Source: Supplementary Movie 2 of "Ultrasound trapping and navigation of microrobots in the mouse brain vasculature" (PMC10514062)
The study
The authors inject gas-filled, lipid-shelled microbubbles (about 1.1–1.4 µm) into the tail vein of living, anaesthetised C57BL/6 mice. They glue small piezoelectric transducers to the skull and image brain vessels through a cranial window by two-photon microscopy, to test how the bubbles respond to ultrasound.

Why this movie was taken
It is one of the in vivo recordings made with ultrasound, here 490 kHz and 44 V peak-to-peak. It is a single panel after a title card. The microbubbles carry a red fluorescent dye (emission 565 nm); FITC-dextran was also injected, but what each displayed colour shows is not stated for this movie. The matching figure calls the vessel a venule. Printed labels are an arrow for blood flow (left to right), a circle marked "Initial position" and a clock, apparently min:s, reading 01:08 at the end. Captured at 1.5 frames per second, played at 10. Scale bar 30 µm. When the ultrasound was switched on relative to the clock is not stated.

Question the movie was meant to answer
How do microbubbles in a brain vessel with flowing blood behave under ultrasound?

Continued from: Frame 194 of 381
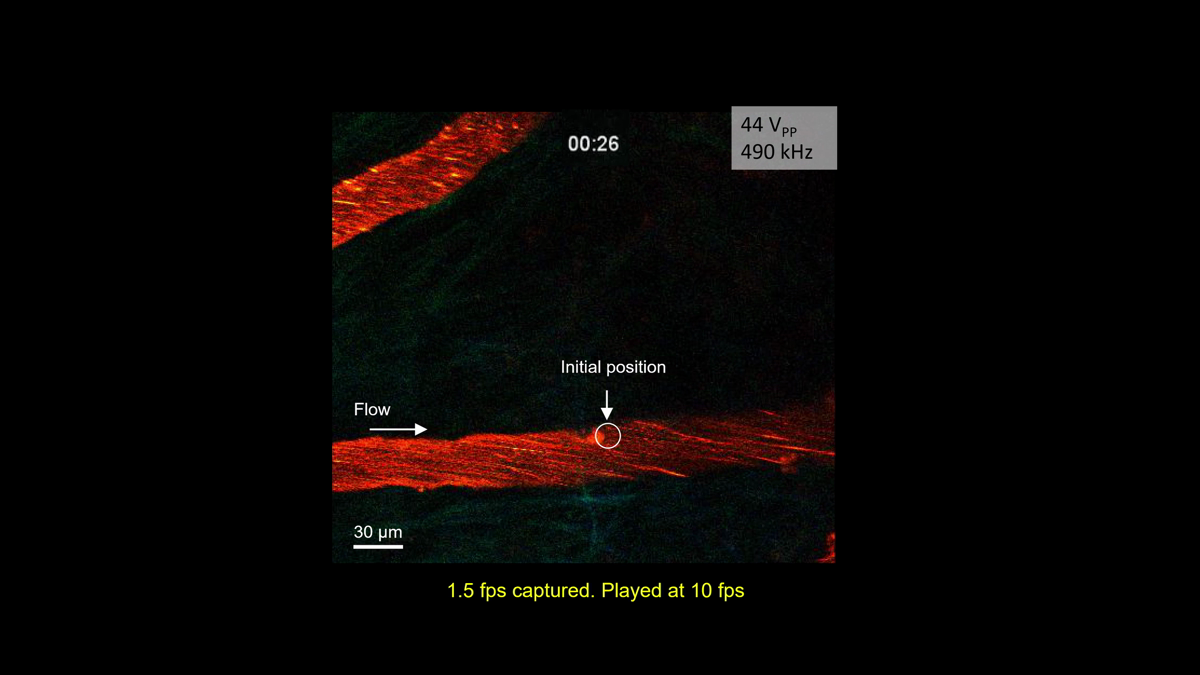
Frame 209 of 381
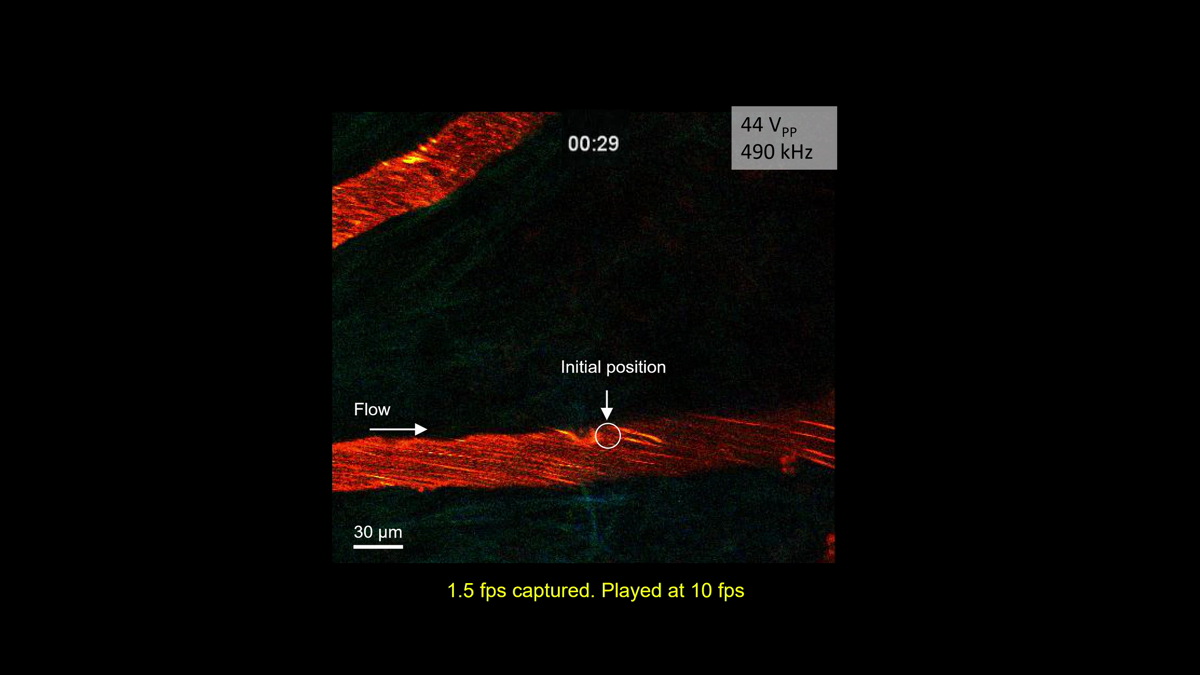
The body makes its fastest upstream advance so far, against the blood. Over these three seconds it moves from about 6 to 8.5 µm from its starting point, approaching 1 µm/s, and leaves the circle showing ordinary lumen streaks. The signal near the opposite wall stays fixed. Even this burst is thousands of times slower than the centre-line blood flow of about 2.4 mm/s reported for mouse cortical venules (PMC10362155). It fits an acoustic push along the endothelium, where drag is low, but a crawling leukocyte is not excluded.

At 00:29 a bright streak just upstream dips away from the wall and curves back beside the body. This is probably a bubble or other bright particle steered around a protruding obstacle, and it outlines the dark notch that now lies immediately upstream of the body. The obstacle therefore seems to include a part that excludes dye as well as the bright part. Bright streaks just downstream could be shed bubbles or simply passing ones; a single moment cannot tell.

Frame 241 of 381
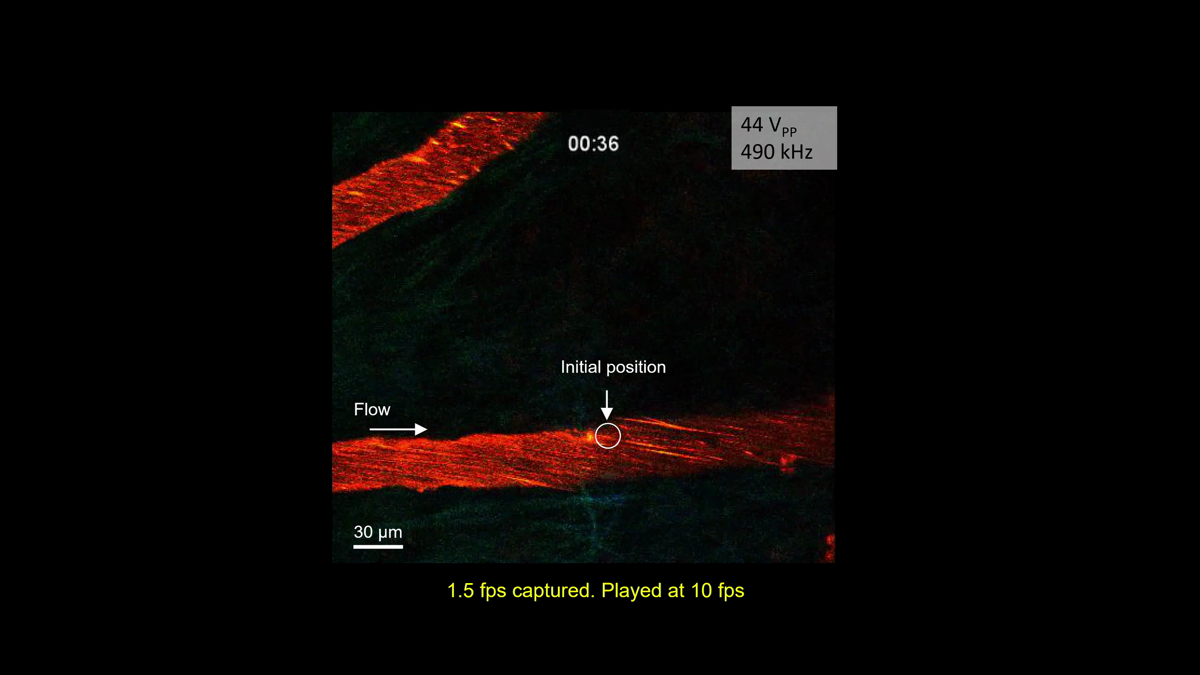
The body slows after its burst but keeps advancing against the venule's flow. From 00:29 to 00:36 it goes from about 8.5 to 10 µm upstream of its start, roughly 0.2 µm/s, with no reversal, while the signal near the opposite wall is unmoved. Averaged over the recording the speed is nearer 0.3 µm/s, or some 17 µm per minute, a pace a crawling leukocyte could probably match, so speed alone does not favour an acoustic drive.

Its signal also becomes brighter and more sharply defined over these seconds, beginning around the time a bright streak ran along the wall up to it at 00:31. This brightening builds and persists, unlike earlier passages, so a bubble cluster may have captured bubbles through secondary acoustic attraction. Tighter packing, or movement into a part of the vessel that lies in better focus, could produce the same change; the lumen itself is brighter upstream, and no join is resolved. A dark notch and a faint spot on its far side sit just upstream of the body throughout.

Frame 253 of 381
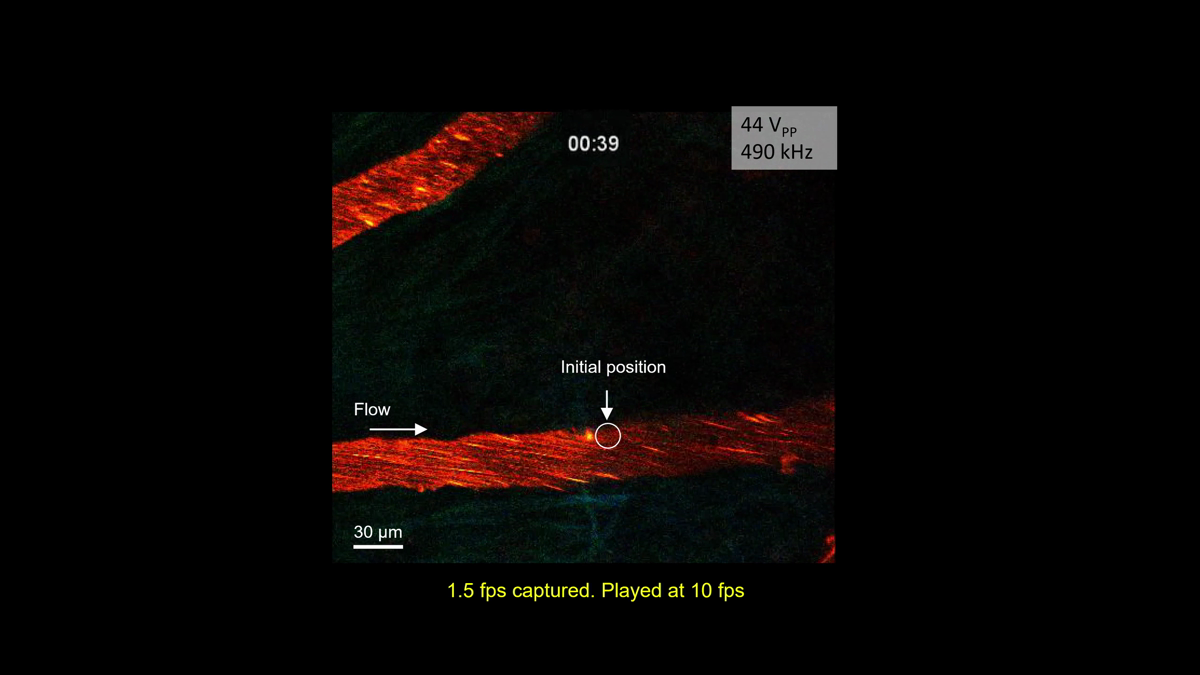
The body is close to a standstill at the venule wall, about 10 µm upstream of its starting point, so drag and the driving force are almost balanced. From 00:36 to 00:39 it gains less than half a micrometre, continuing its slow advance without stepping back, while the streaks around it are repeatedly replaced. Its progress so far looks like slow creep with one faster burst, which could reflect uneven friction on the endothelium, small changes in flow or acoustic push, or the changing grip of a crawling cell.

The brightening noted after 00:31 has now lasted about eight seconds, which argues against a passing particle. The bright core is compact, roughly 5 µm across, smaller than a typical leukocyte. But a dark gap and a faint spot lie along the wall just ahead of it, and if they belong to the same object its full length is about 12 µm, so the core's size does not exclude a partly labelled cell.

Bright streaks near the same wall, some 50 µm upstream at 00:38, were swept on by 00:39 without enlarging the body, so no further capture is evident.

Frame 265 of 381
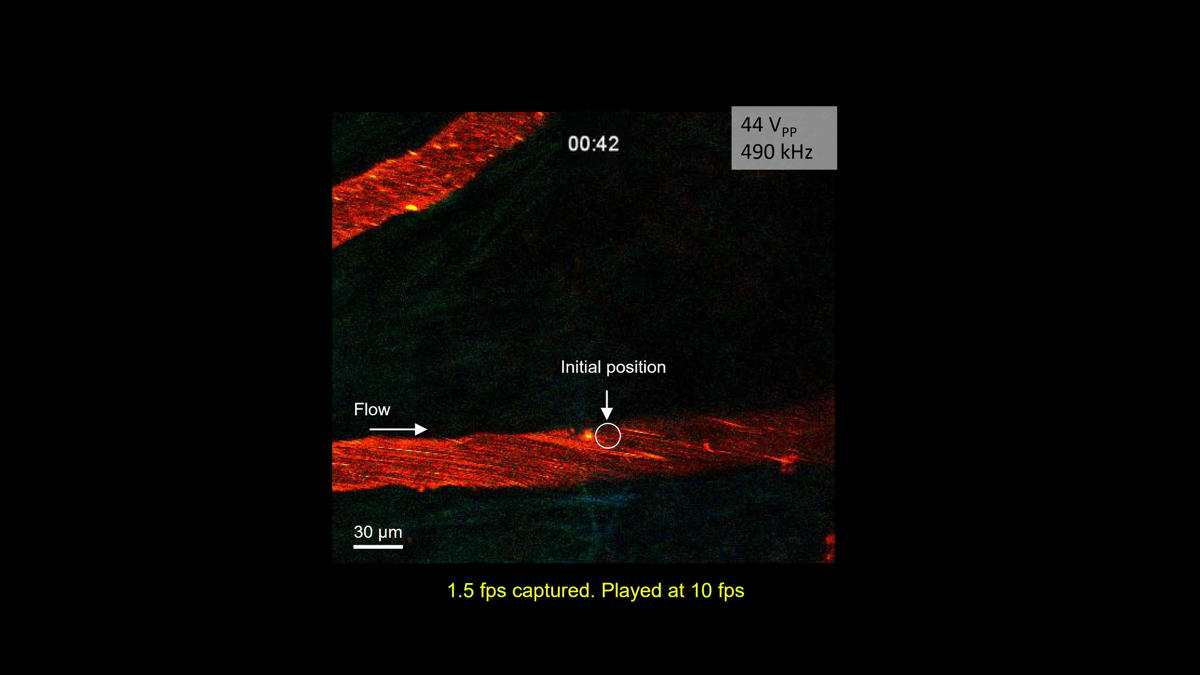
The body keeps edging upstream along the venule wall, from about 10.4 to 11 µm from its start between 00:39 and 00:42, so the driving force only just exceeds drag. A step this small shows up as a trend rather than between neighbouring images. Lumen streaks are replaced around it, and it sheds no visible material.

Just upstream, a small dark gap with a faint spot beyond it is now easier to see along the wall. Both have moved upstream at least as far as the body since the middle of the recording, keeping about 10 µm between the spot and the bright core, so they are probably parts of one travelling object or are pushed or led by it, not fixed features of the wall. A crawling leukocyte, its cell body excluding dye and carrying bright material at its downstream end, would look like this. A cluster with an unlabelled or gas-filled part could also do so.

In the neighbouring vessel, compact bright spots appear at different places along the wall at 00:40 and 00:42. These are probably separate bubbles or clusters moving slowly near the endothelium, with no lasting capture shown.

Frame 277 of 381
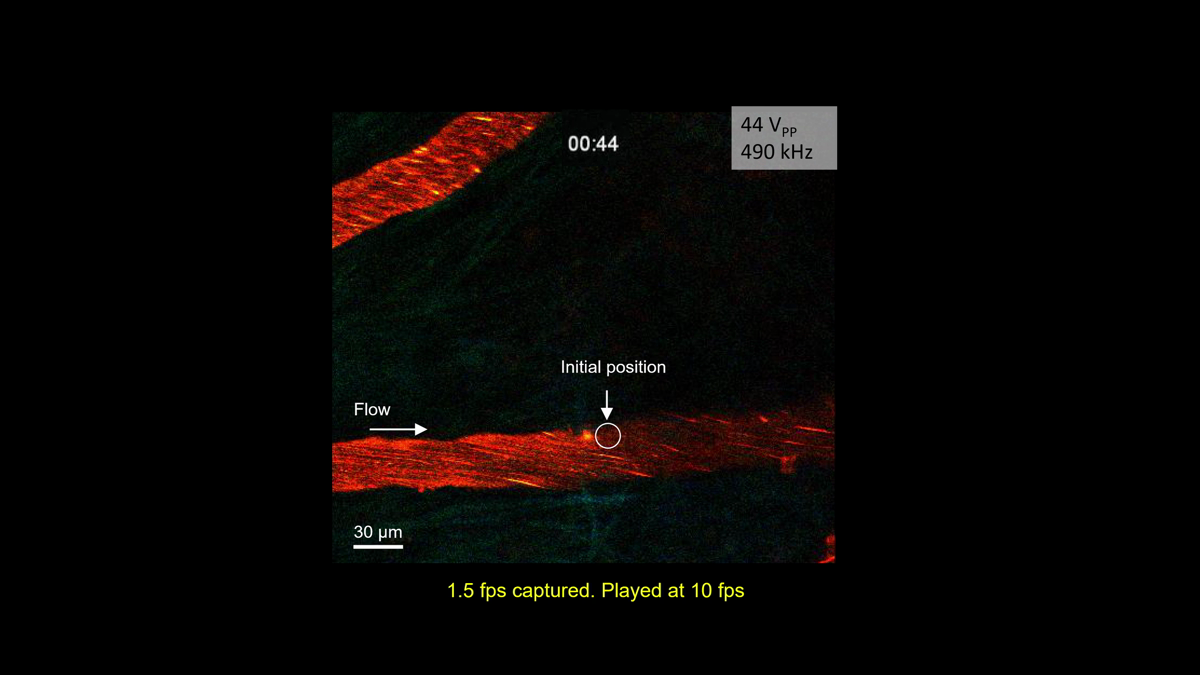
The body creeps on upstream along the venule wall, reaching about 11.7 µm from its start by 00:44 at roughly 0.2-0.3 µm/s. The drive still only slightly exceeds drag, and slight changes in size and brightness are flicker. Bright streaks cross its original site at 00:44 and are gone at the next moment, while the body remains, so they are better read as passing particles than as bubbles shed from it.

The small dark gap and faint spot persist just upstream while the blood beside them is replaced. A passing red cell is therefore unlikely. They are not standing still either: they shift upstream with the body, and the gap has become wider and darker than it was at 00:36. An irregularity of the wall would be overtaken instead. This favours one structure about 12 µm long, with its front slightly outpacing its bright downstream end, as an extending cell might do; a cluster with a dye-excluding part remains possible.

In the neighbouring vessel, the compact spot seen at the wall at 00:42 disappears within about a second, supporting brief near-wall transit there rather than capture.

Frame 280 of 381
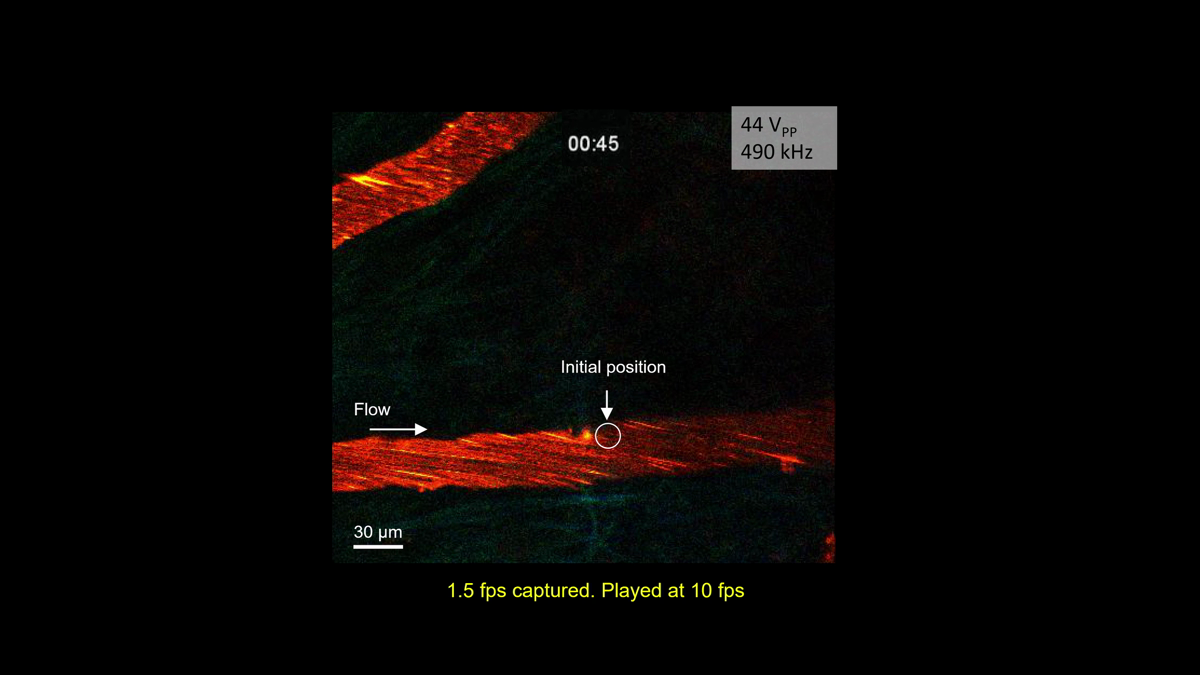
The body makes no measurable step along the venule wall in this further second, lying about 12 µm upstream of its start. At its recent pace it would gain only about 0.2 µm, too little to see between neighbouring images, so this is continued slow creep or a brief hold. The dark gap and faint spot just upstream keep their distance, and the slightly brighter signal is within flicker.

The blood passing the body gives a better sense of the load on it. Several bright particles streak along its own wall, ending just short of it, and their tilt is steeper than that of many streaks deeper in the lumen. This suggests slower near-wall flow. If the scan fills most of each frame time, the tilts imply very roughly 1-1.5 mm/s near the wall and 2-3 mm/s deeper, in line with the centre-line average of about 2.4 mm/s reported for mouse cortical venules (PMC10362155), so my earlier drag estimate of tens of piconewtons may be too low. Those particles could supply bubbles to a cluster, but no capture is visible. In the neighbouring vessel, a large bright patch is probably a passing cluster.

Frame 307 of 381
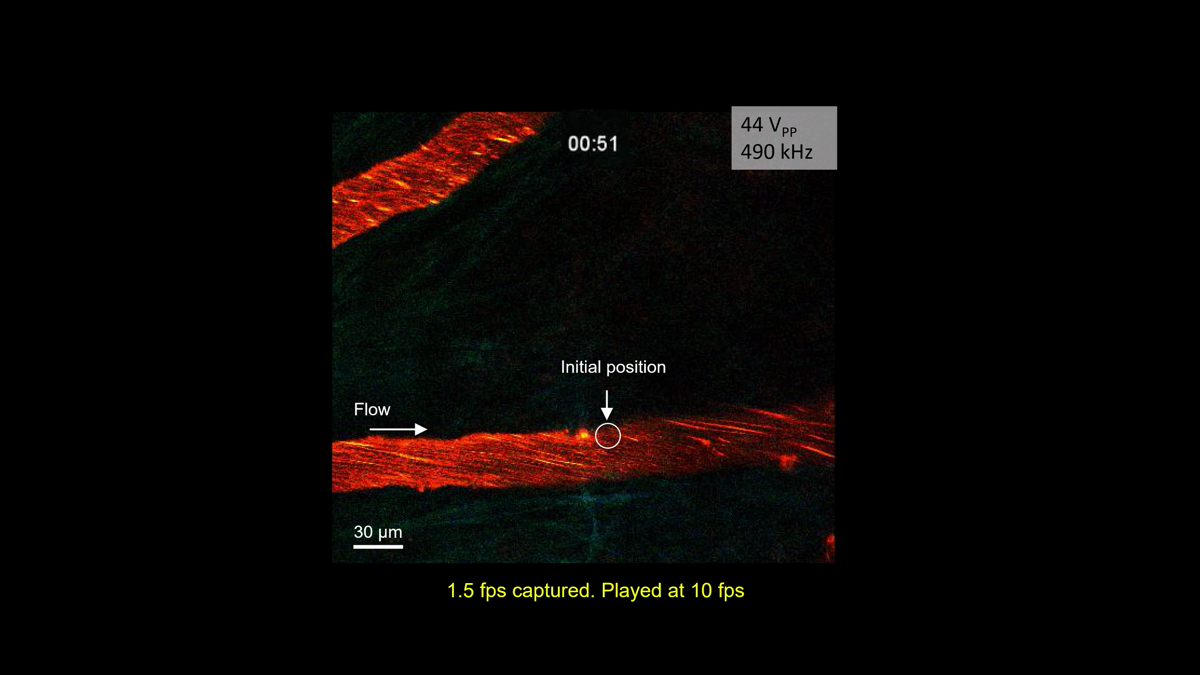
The body is picking up speed upstream along the venule wall. Between 00:45 and 00:51 it advances from about 12 to 14 µm from its start, rising from roughly 0.2 to 0.4 µm/s, while the fixed signal downstream does not follow. The driving force now exceeds drag and friction by a little more than before.

The faint spot ahead moves upstream too, so the dark gap is carried along and not overtaken: until about 00:48 the front had been gaining on the bright core, leaving the gap widest, and now the core is closing up behind it. Front extension followed by the rear catching up is how a crawling cell moves, so this pattern modestly strengthens that reading. Two linked bubble clusters, or a cluster with a dye-excluding part, pushed unevenly along rough endothelium could also behave this way.

At 00:50 a bright tail stretches downstream from the body into the circle, then is gone at the next moment. It could be a shed bubble or a particle passing beside it. The body stays equally compact and bright, so neither substantial loss nor capture is supported.

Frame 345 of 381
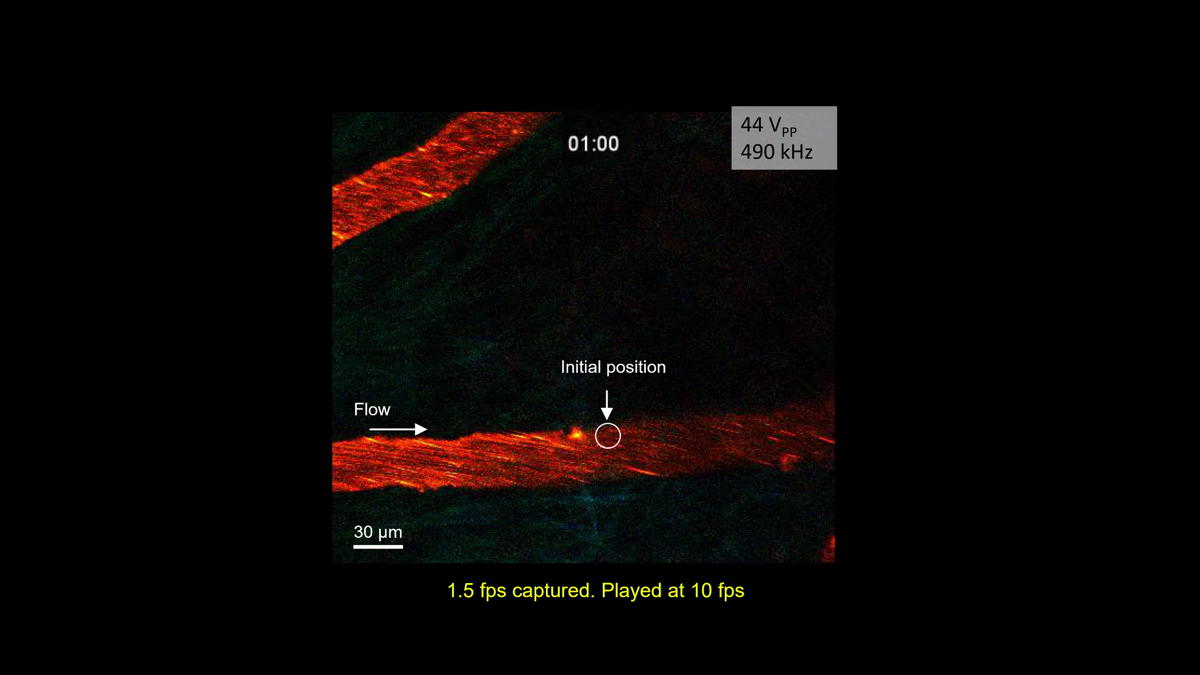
The body is moving steadily upstream along the venule wall, so whatever drives or carries it now clearly exceeds drag and wall friction. From 00:51 to 01:00 it advances from about 14 to 18 µm from its start, roughly 0.4-0.5 µm/s, its fastest sustained stretch. Blood keeps streaming past, and the irregular signal downstream stays fixed.

The faint spot just upstream travels in the same direction by about 3 µm, and the dark gap between the two shortens from about 6 to 5 µm without closing. The gap is therefore neither a barrier nor a hollow in the wall; it goes with the body. A leukocyte whose rear is catching up with its front would do this, with the bright material carried at its downstream end. So might two acoustically driven clusters drawn together by secondary forces, with something unlabelled between them.

The body is also slightly brighter by the end. Without a visible join, and with the vessel brighter and probably better focused upstream, this does not demonstrate bubble capture.

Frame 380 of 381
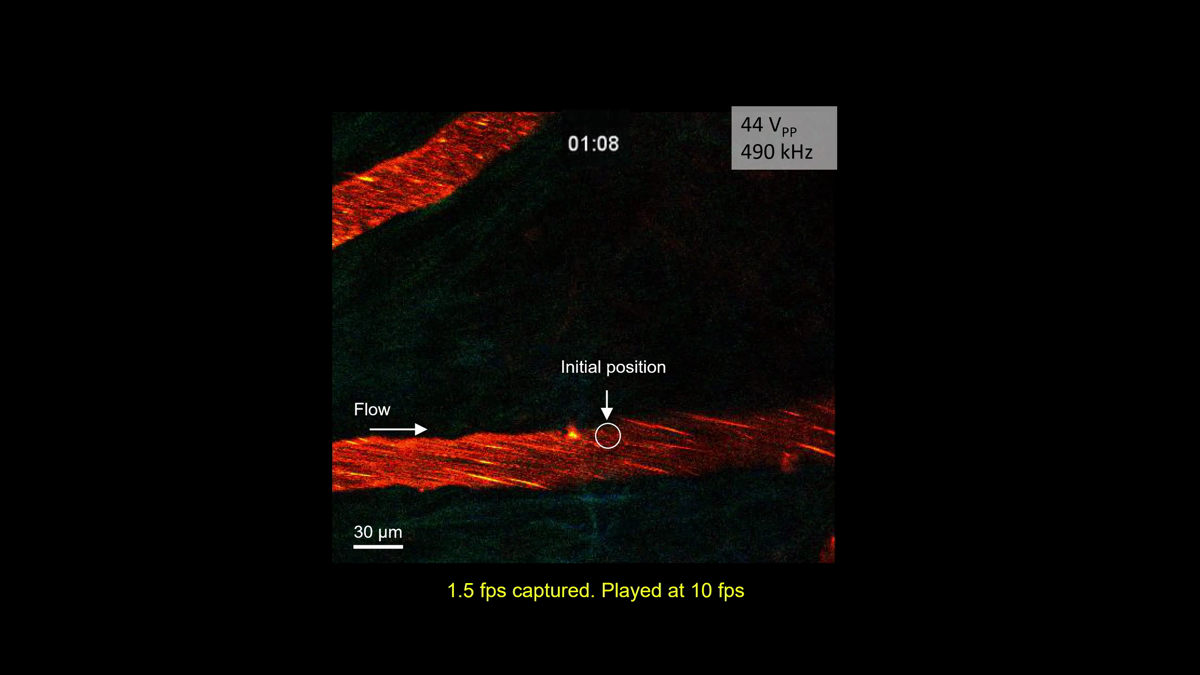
The body ends the recording still at the venule wall and still advancing, about 20 µm upstream of where it began. It goes from about 18 µm at 01:00 to 19 µm at 01:04 and 20 µm by 01:08, near 0.3 µm/s, with the signal near the opposite wall fixed. The faint spot ahead has moved on by only about 1 µm, so the dark gap between them has shrunk to about 3.5 µm but is still visible; the body has drawn closer to its travelling companion without reaching it. Its brightness holds steady, and no bubble capture is shown.

Over 68 seconds the body averaged about 0.3 µm/s against blood moving thousands of times faster, so passive adhesion cannot explain the net travel. Acoustic force on a wall-held bubble cluster, sliding or rolling in the slow near-wall layer, could. So could a leukocyte crawling upstream with bubbles or dye attached to it: the bright core, dark gap and leading spot move as one structure about 12 µm long whose front and rear advance in turn. Without a sound-off period or a cell label, this movie alone does not separate them.

